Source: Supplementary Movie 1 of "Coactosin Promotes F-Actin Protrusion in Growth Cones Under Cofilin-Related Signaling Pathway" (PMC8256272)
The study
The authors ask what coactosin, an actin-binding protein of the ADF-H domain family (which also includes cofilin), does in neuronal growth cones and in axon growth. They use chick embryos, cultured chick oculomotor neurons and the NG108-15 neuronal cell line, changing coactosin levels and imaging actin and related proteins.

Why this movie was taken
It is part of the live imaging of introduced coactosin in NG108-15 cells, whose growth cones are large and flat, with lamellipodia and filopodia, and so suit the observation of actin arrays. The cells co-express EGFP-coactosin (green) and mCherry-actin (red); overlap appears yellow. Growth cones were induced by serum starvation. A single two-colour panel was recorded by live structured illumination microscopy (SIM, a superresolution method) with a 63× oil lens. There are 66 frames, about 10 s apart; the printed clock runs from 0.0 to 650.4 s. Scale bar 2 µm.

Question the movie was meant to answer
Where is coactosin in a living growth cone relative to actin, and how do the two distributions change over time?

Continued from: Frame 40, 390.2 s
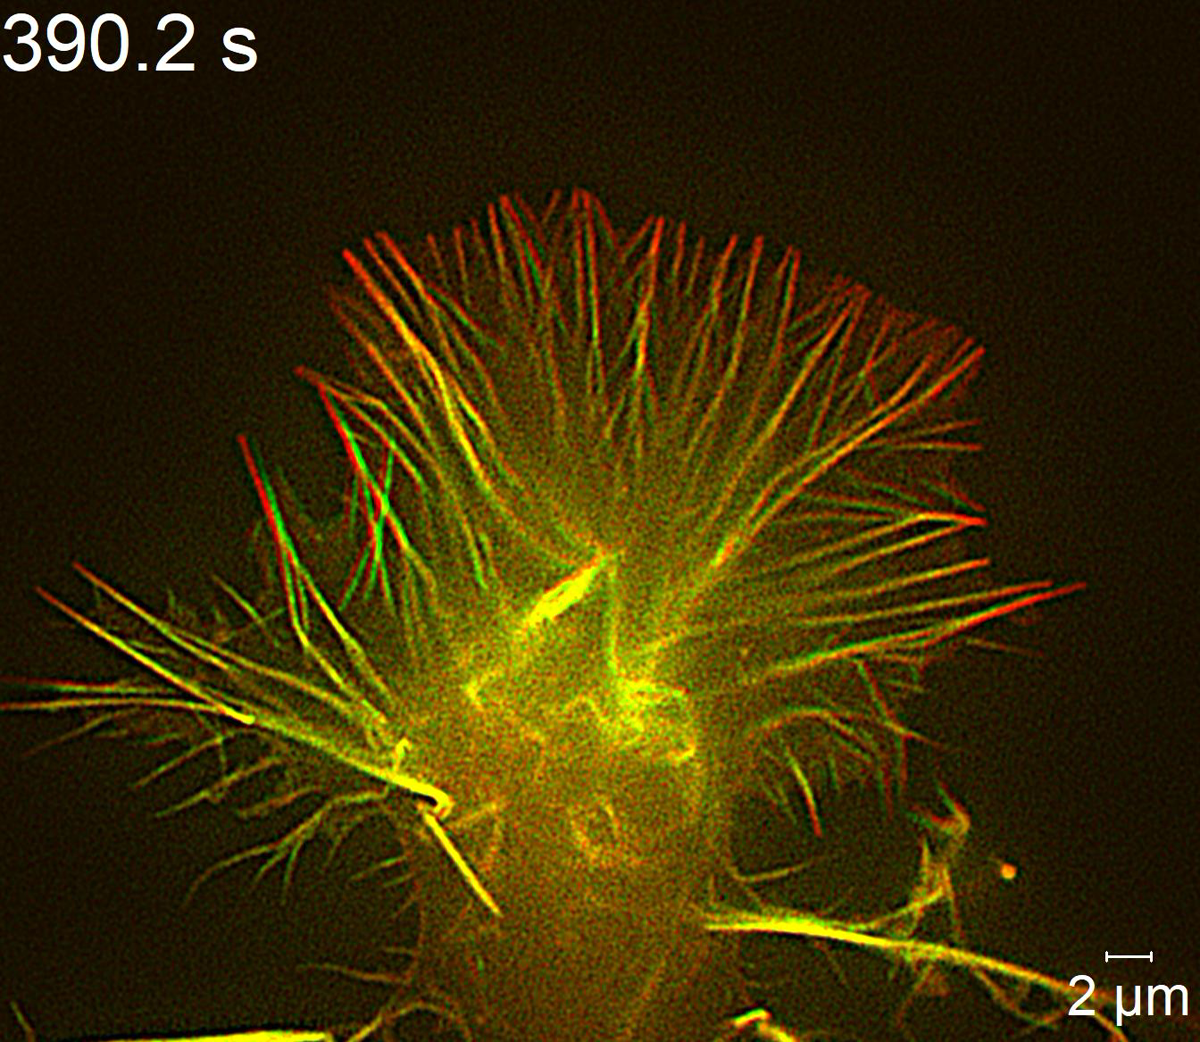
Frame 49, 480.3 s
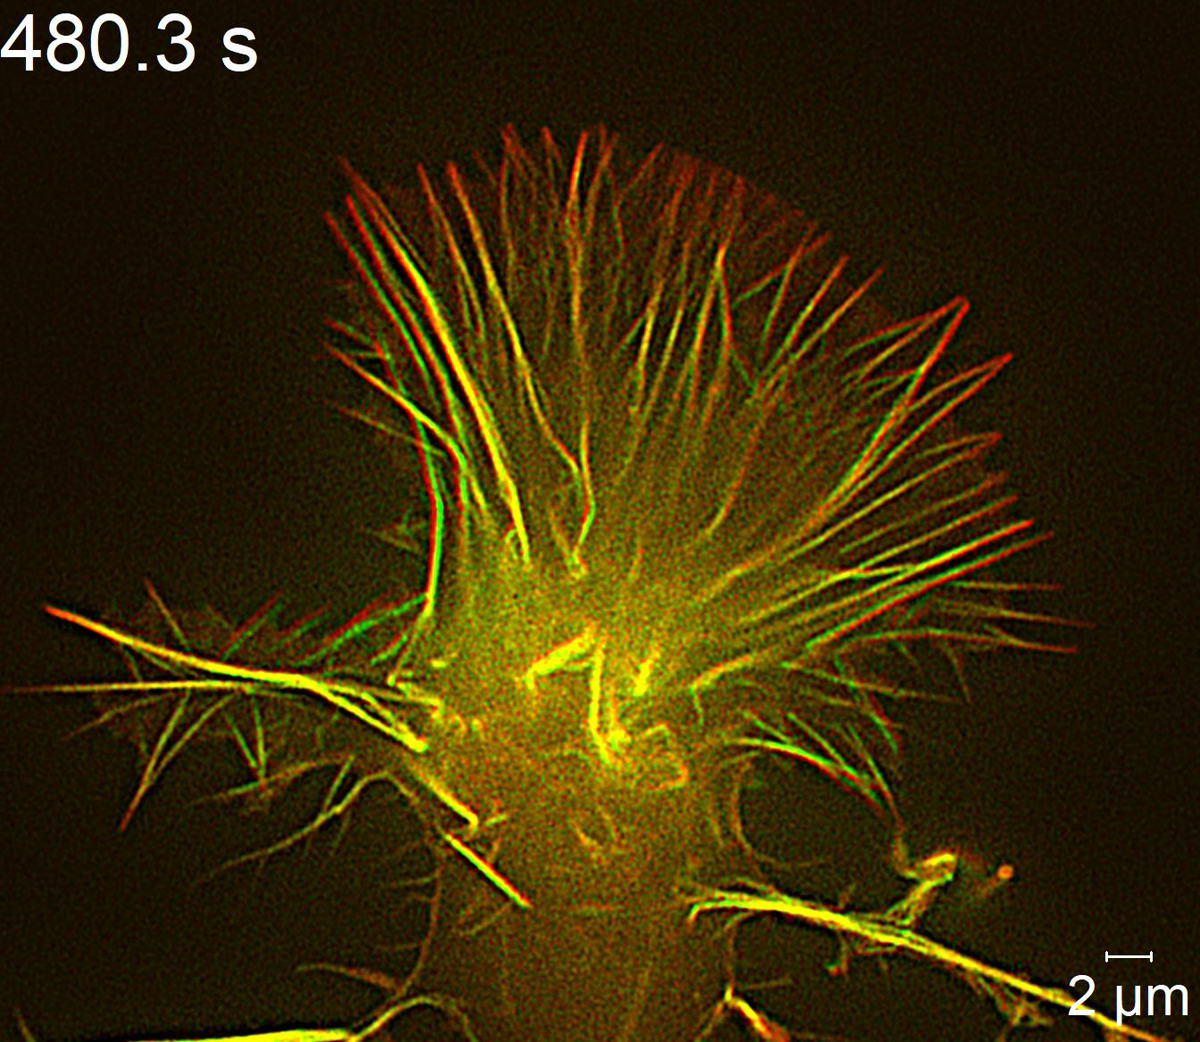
The growth cone is extending faster while still breaking its actin array behind the edge, so peripheral advance does not wait for central clearance. The front gains nearly 3 µm, mostly after 420 s, when a smooth mCherry-actin-rich veil spreads between the bundles. Veil and tips remain EGFP-coactosin-poor even during this faster growth, as delayed binding predicts.

Left-shoulder bundles detach from the oblique rod by 400–420 s. The rod then slides at only about 2–2.5 µm/min, well below its earlier rate, yet stays dense and bright in both markers as it reaches the central domain, so losing its supply of new filaments does not dissolve it within a minute. The older ring deeper in is still visible in mCherry-actin but weak in EGFP-coactosin, so the two markers part company on aged remnants. The right-hand cable breaks by 420 s, leaving a knotted inner fragment. A central bundle's free inner end moves at about 6 µm/min until 460 s, then slows and kinks by 480 s, linking buckling to deceleration.

The sweeping left filopodium crosses about 6–7 µm and gathers against the flank bundles, probably pulled by flow or crosslinking. Coactosin follows the fragments without an obvious buildup before breakage.

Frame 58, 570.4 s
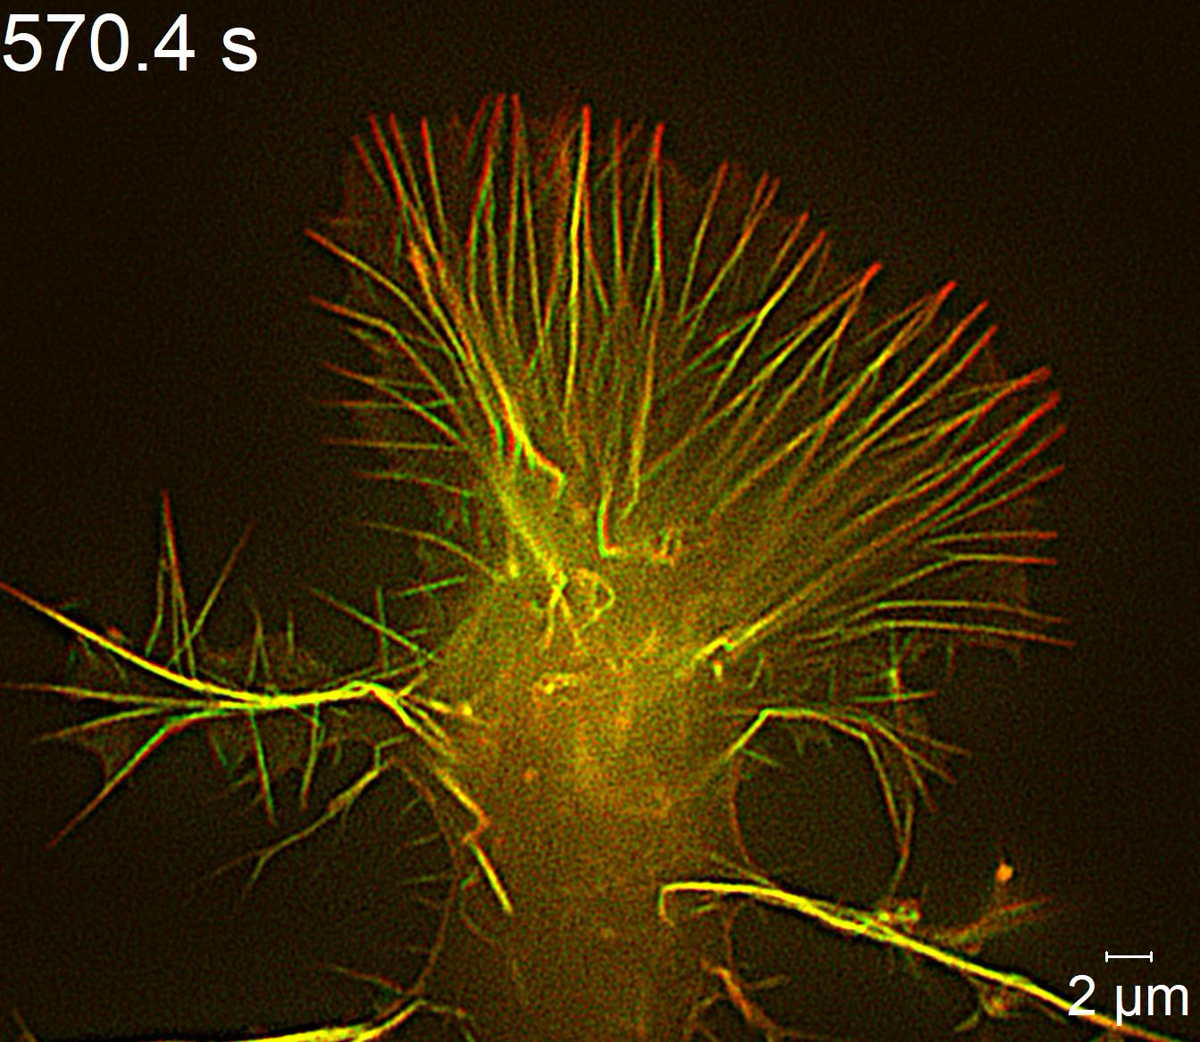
The growth cone is completing its actin cycle: older central bundles disappear while newer ones arrive, fold and stall in nearly the same region. The old ring is lost by about 520 s, more than four minutes after its cable separated, and the oblique and upright rods fade over about 60–90 s, leaving a small curl and diffuse signal. The markers do not always go together. At about 520 s the upright rod and the loop beside it are still clear in mCherry-actin but faint in EGFP-coactosin, whereas the oblique rod shrinks in both. Coactosin may leave some old bundles slightly before their actin, though a small focus change around that time weakens this reading.

The central kink slides inward at about 4 µm/min until 500 s and folds into a triangular loop; it almost stops after 540 s as its outer shaft fades. A neighbouring bundle's freed inner end hooks between 540 and 560 s and then slows too, so stalling recurs wherever flow meets the transition zone.

The front pauses until about 520 s, then gains about 1 µm. Straight bundles now cross the former veil, perhaps by gathering its filaments. EGFP-coactosin lines their shafts behind mCherry-actin-rich tips, as delayed binding predicts. The left flank cable is lost by 560 s, and short filopodia and veils spread there.

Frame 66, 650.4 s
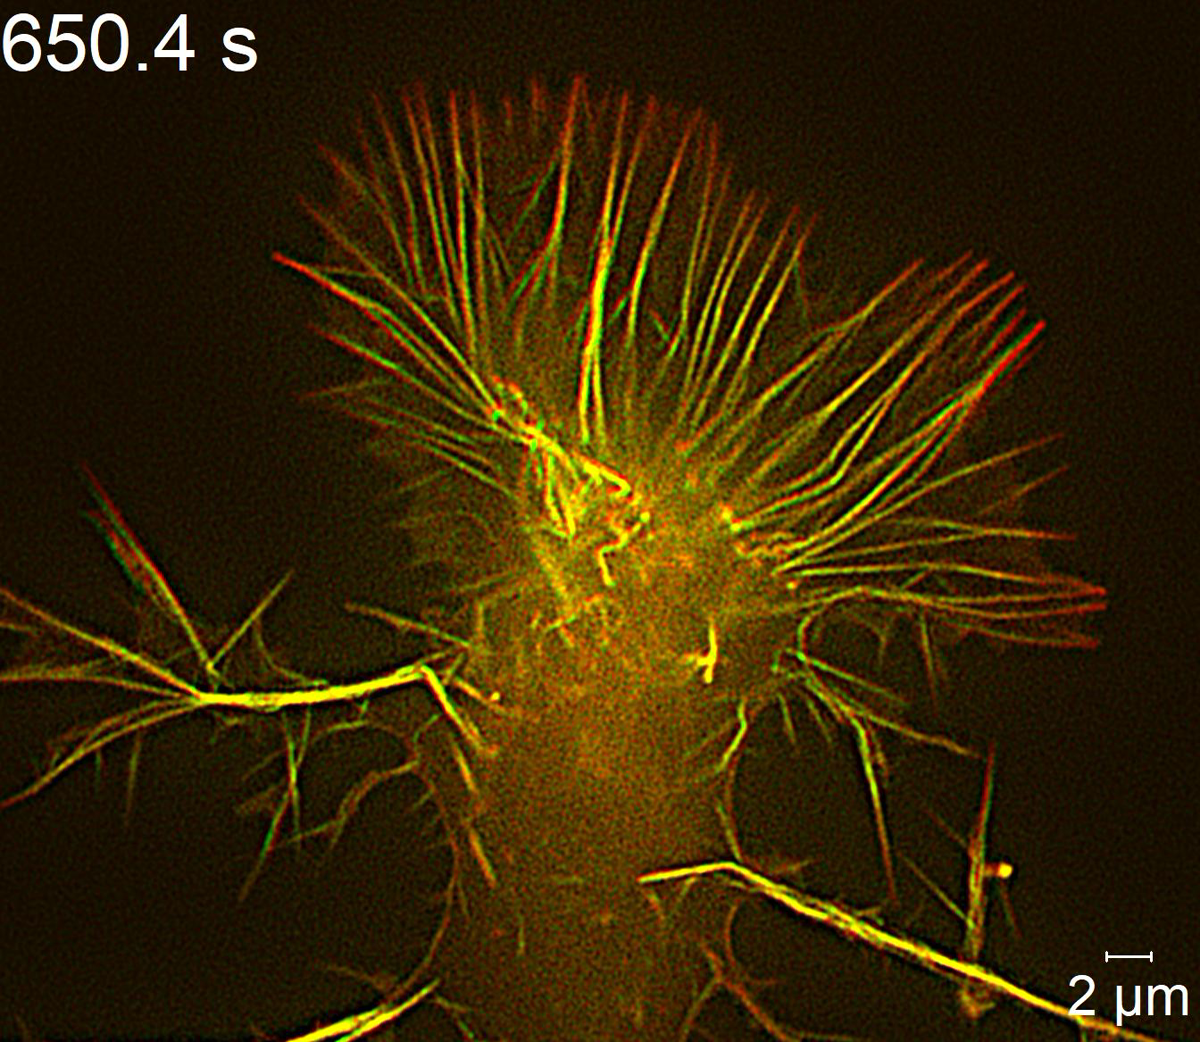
The growth cone ends the movie as it began, assembling actin at its edge while crushing older bundles at the transition zone. Arriving front bundles bend by 600–620 s, then pack into an oblique tangle; one central shaft parts from it by about 640 s while its outer portion stays forward. Right-hand bundles lose their inner connection by about 610–620 s, leaving a nearly stationary fragment and freed inner ends that kink, probably under compression. The triangular loop breaks up and fades in both markers, while the small curl left by the oblique rod turns mCherry-actin-dominated before it fades.

The left shoulder and right flank gain about 1–1.5 µm, while a notch opens between them at the right front, so the balance between assembly and flow remains local. Short oblique links behind the veil slide inward at roughly 5–6 µm/min, already carrying EGFP-coactosin; tips and veils remain mCherry-actin-rich.

Across the movie, coactosin appears to join actin after assembly and stay through flow, bending and breakage, but some aged remnants lose its signal before their actin. Delayed binding best fits the peripheral pattern, but colocalization cannot reveal its exchange rate or whether it stabilises filaments.

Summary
The growth cone runs an actin treadmill. In growth cones generally, filaments assemble at the leading edge, are carried rearward by polymerization and myosin II, and are taken apart near the transition zone. Here its front advances about 11 µm in 650 s, although neighbouring parts of the edge often gain and lose ground independently. The bundle features that can be followed meanwhile slide inward at about 4–6 µm/min and slow near the centre, so assembly must usually outpace flow at the front.

Early on (0–120 s), bundles break at their inner ends while coactosin-poor veils and filopodia extend. From 170 to 310 s, bundles converge, kink and curl into arcs. From 310 to 480 s, freed bundles fold into rods and tangles, and the front advances fastest after 420 s, behind a smooth veil. By 570 s the central rods have faded over about 60–90 s, and by 650 s newly arrived bundles have crumpled in turn. Behind the front, the broad fan narrows to a neck about 12 µm wide.

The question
EGFP-coactosin lies along bundle shafts and on bent, broken and tangled actin, as well as diffusely in the central domain. It is sparse at front filopodial tips and in growing veils: relative to mCherry-actin it covers half its rise about 1.5 µm behind the tip and levels off by about 3 µm, a profile that hardly changes during the movie. It therefore probably binds after assembly and stays on through flow, bending and breakage. At the other end of the cycle the match is looser, because several old central remnants lose EGFP-coactosin before mCherry-actin.

The movie answers where coactosin lies clearly, but how the distributions change only partly. The actin-rich rim shows at 0.0, 120.0 and 480.3 s, the lengthened shaft at 170.1 s, decorated remnants at 310.2 s, and mCherry-actin-dominated remnants at about 390–520 s. The whole-cone EGFP to mCherry ratio falls by about 40%, fastest in the first 150 s; faster EGFP bleaching probably explains much of this, so it cannot be read as loss of coactosin. Binding kinetics and function remain unresolved. The authors' control growth cone without introduced coactosin also gathers and kinks its bundles, so this remodelling does not need the extra coactosin.

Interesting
1. The coactosin-poor rim keeps its place as the edge advances. Flow speed implies a lag of about 20 s to half and 40 s to full signal, so binding might await filament ageing, a change in crosslinking or loss of a competitor. In hippocampal growth cones, fascin is enriched distally and cofilin toward the filopodial base [PMC9068697], and human coactosin-like 1 competes with cofilin for filaments [PMC3890291], which makes shared filament-state or crosslinking rules plausible. I am fairly confident of the gap, less so of its cause. Single-molecule imaging, fascin depletion and binding assays on filaments in different nucleotide states could test this.

2. Some bundles keep sliding inward after losing their inner connections, so pulling through the inner end is not essential. Distal polymerization or the surrounding network may move them. Confidence is moderate. Laser cutting with actin speckle tracking, with and without myosin II inhibition, would separate these forces.

3. Remnant lifetime varies widely. Many central fragments vanish in about a minute, one ring lasts more than four, and a thick coactosin-bearing cable on the lower right flank persists throughout. The ring, the upright rod and the last curl of the oblique rod become mCherry-actin-dominated before they fade. Coactosin might leave first and expose filaments to cofilin, since coactosin-like 1 protects filaments from cofilin in vitro [PMC3890291]; but unexchanged EGFP may simply bleach faster, and focus shifts add uncertainty. Confidence is low to moderate. Swapped fluorophores, a bleaching control and a cofilin marker could test this.

